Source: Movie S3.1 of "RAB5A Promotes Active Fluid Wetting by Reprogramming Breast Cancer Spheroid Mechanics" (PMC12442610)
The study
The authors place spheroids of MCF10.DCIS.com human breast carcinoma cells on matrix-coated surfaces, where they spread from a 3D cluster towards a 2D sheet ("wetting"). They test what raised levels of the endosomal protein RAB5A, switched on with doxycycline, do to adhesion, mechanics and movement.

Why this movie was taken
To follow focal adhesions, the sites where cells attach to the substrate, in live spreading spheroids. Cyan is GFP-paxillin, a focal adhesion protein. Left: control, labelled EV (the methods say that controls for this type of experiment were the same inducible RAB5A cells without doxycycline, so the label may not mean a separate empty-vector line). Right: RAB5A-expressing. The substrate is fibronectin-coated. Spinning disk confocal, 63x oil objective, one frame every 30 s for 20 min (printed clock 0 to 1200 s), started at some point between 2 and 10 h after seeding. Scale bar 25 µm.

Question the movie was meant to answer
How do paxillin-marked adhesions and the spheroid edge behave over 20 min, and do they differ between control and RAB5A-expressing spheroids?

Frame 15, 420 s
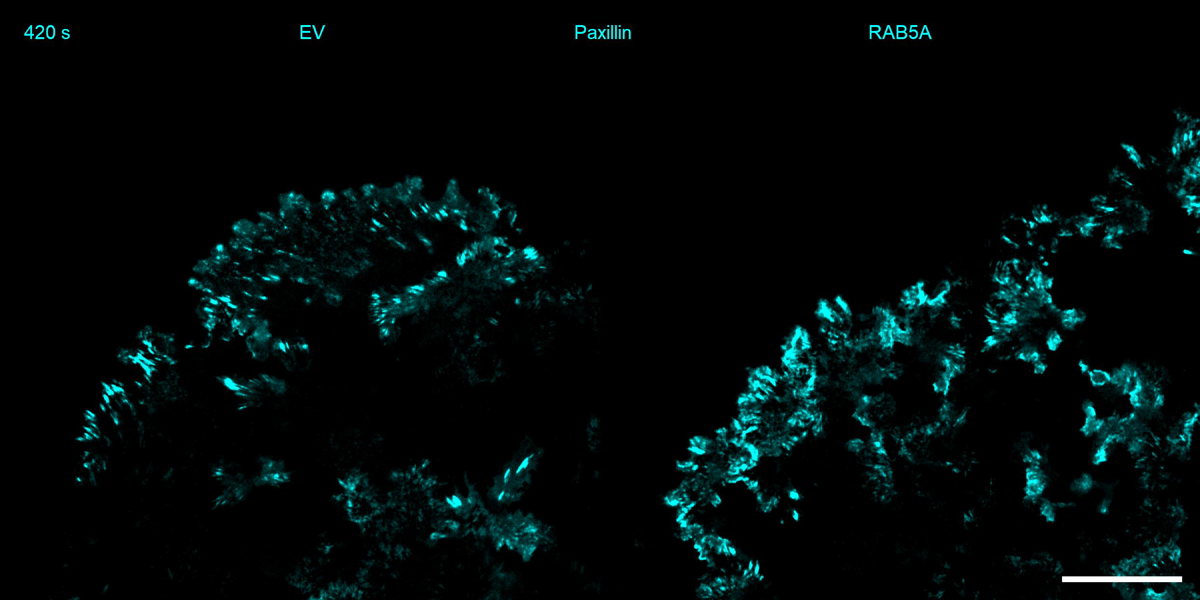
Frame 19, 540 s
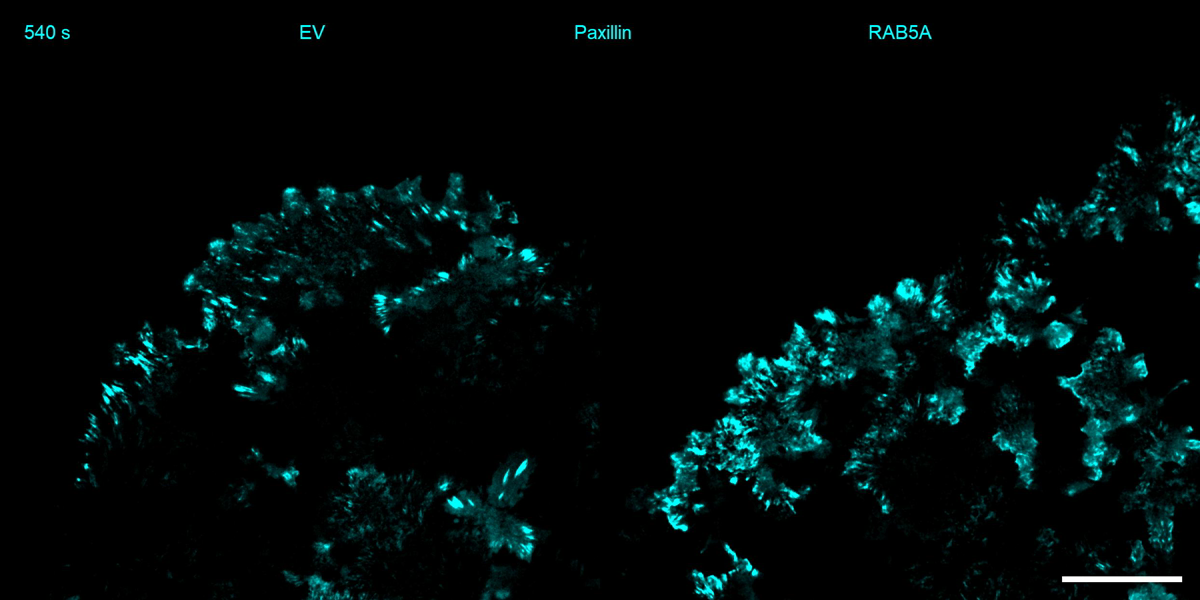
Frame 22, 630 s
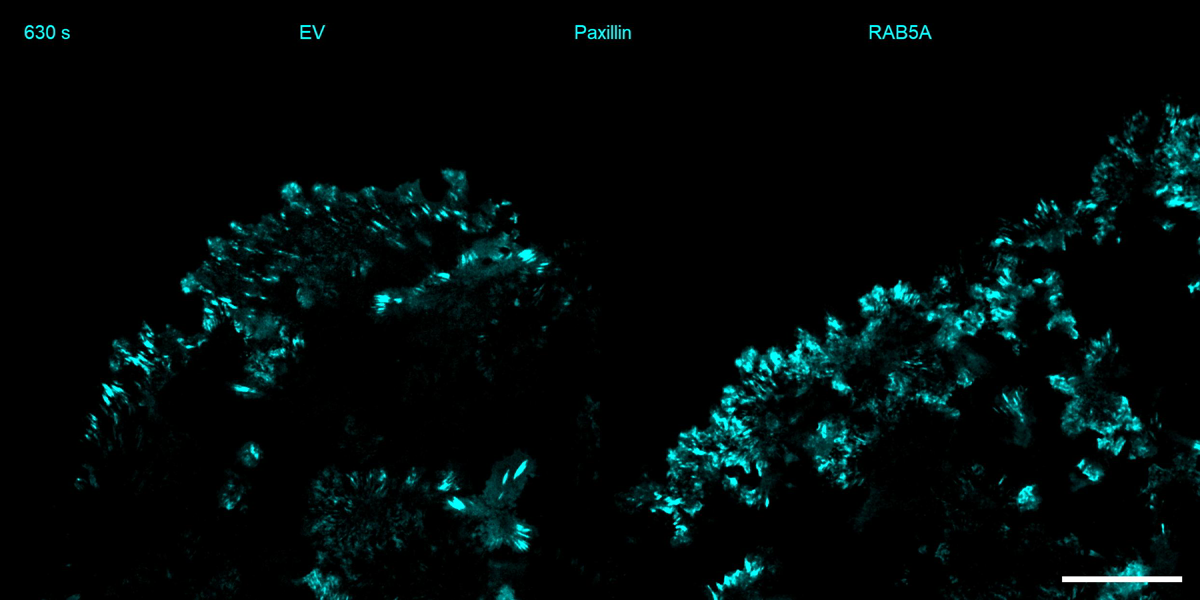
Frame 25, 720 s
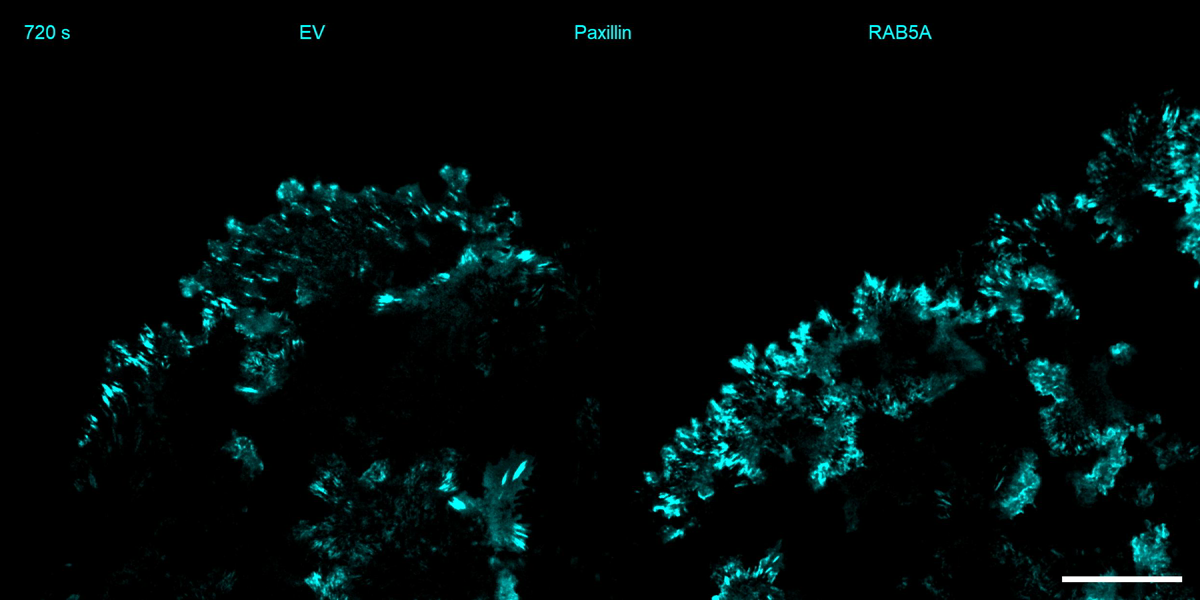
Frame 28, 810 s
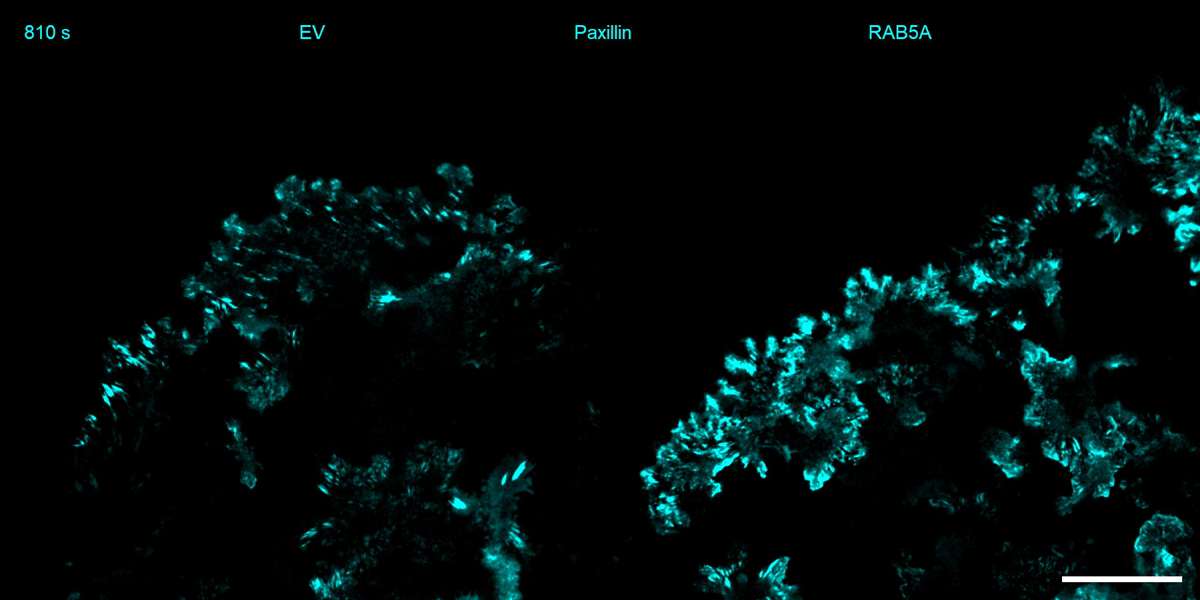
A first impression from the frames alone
RAB5A contact areas carry a second, streak-lined front pointing back under the spheroid. Seen: at about 480-540 s and again at 660-840 s, inner contact areas end in convex, comb-like margins of paxillin streaks pointing into the cluster, resembling the outward front. Some of these margins gain ground inward while the outer rim advances. Known: rim cells in spreading sheets are usually polarised outward. Inference: rim cells may spread both ways, or second-row cells may extend protrusions backward. Either would mean that spreading here is not simply polarised toward free space.

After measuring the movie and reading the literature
One adhesion patch advances back under the spheroid
Behind the advancing edge of a RAB5A spheroid one adhesion patch clearly grows inward under the cluster, but such events are a minority (4 of 35 counted), occur as often in the control (5 of 18), and most inward-facing borders are withdrawing, so there is no organised second front.

As a carcinoma spheroid spreads on fibronectin, rim cells send lamellipodia into free space. The first reader saw, in the RAB5A half of this paxillin movie, a second streaked front facing back under the cluster. The test that would decide whose front it is, mosaic membrane labelling, cannot be run on this movie. The test that could be run, comparison with the control, came out against a RAB5A-specific front: inward gains of at least 5 µm are 4 of 35 events in RAB5A and 5 of 18 in control, one field each.

What is seen: convex, textured inner margins do occur at the stated frames. Of three margin groups examined, one advances inward. The lower side of a lobe gains 10 µm in frames 16-25, stalls, then gains 9 µm in frames 29-36, at 2-3 µm/min, with little dependence on threshold. The streaked right side of that lobe barely moves, about 2 µm, and its streaks have no radial order. The most comb-like margin has radial streaks but is withdrawing, and the 480-540 s arc faces the rim and gains that way.

Over the whole RAB5A panel, after brightness equalisation, 24% of inner margin advances and 47% retracts, in net retraction in all five time blocks. Interior margins facing the rim show 43% and 32%, net advance in all five. The outer rim, as a positive control, gives 34% and 17%. The event counter misses the one lobe seen by eye, so its counts are lower bounds, and its lack of inward events in frames 16-29 is not counted as a negative.

The best reading is that interior contacts in this field shift outward on balance, with local inward excursions. Cell identity and cause are untested. Rear protrusion by a rim cell remains possible for the one lobe. Cells landing one by one, which I first favoured, is poorly supported: isolated touchdowns are 1 of 35. Focus drift is unlikely because neighbouring margins move in opposite directions. Two other movies opened cannot show the adhesion layer.

Fig. 3 of the paper shows these fields and their time map; the text describes outward lamellipodia and faster adhesion turnover and random or inward nuclear motion only later. It does not analyse interior direction in the passages read. The nearest opened paper describes protrusions beneath neighbours in sheets. What is left as new is one traced inward example in a wetting spheroid, of modest interest until repeated with labelled cells.

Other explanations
1. Two-way spreading of rim cells, or backward protrusion of second-row cells (the first reader's inference). FOR: lobe D starts continuous with the rim mass and advances inward. AGAINST: 4 of 35 events, control 5 of 18; lobe A/D streaks not radial; whether D is joined to the rim varies with frame and threshold (separate at frames 34-35 in most settings). Needs mosaic membrane labelling, which cannot be done here. About 15%.
2. Undirected making and breaking of contacts. FOR: advances and retractions coexist; control has inward and outward interior events in equal number (5 and 5). AGAINST: the consistent outward asymmetry in the RAB5A panel. About 15%; may suit the control better than RAB5A.
3. Focus or display effect. FOR: brightness drifts oppositely in the two halves. AGAINST: equalisation and thresholds change nothing, and neighbouring margins move oppositely. About 5%.

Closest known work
Nearest opened: PMC8784505 (passages): cryptic lamellipodia in migrating MDCK sheets, protrusions under the cell in front, with growing and shrinking overlap areas. Same: interior cells protrude on the substrate beneath neighbours, with gain and loss phases. Differs: flat sheet, described as polarised along migration, no spheroid. Left as new: an inward-directed example behind the rim of a wetting spheroid, n=1 clearly traced.
PMC12442610 (source, passages): same movie; outward lamellipodia and adhesion turnover; no analysis of interior direction.
PMC11908352 (passages): wetting of the same cell type after IRSp53 loss; no inward adhesion fronts in the passages returned.
The 2017 RAB5A reawakening-of-motility paper, recalled as showing cryptic lamellipodia, was not found: a lead only.

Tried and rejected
Corrected from my first version: lobe D was described as one 9-min advance but has a stall between two stages; the 0.6 µm/min rim speed was called an average but is one line; one-by-one touchdown was the leading explanation but isolated events are rare; the detachment of D from the rim by frames 32-34 is threshold-dependent; the outward bias of rim-facing interior edges, which counted against little common direction, had been left out.
A check edge velocities carried a one-pixel offset and are not used. Streak-orientation tests over the whole field and on the control dome (22%) failed on the outer rim as positive control, so only hand-centred comb B and lobe A are quoted. Line A before frame 23 mixes in arc C. Control edge labels in a check were partly wrong; a check uses a fixed interior polygon instead. The event detector finds rim advance in RAB5A (11 events) but misses lobe D, so it fails as a positive control for that kind of inward event. Events are not independent samples: one field per condition.

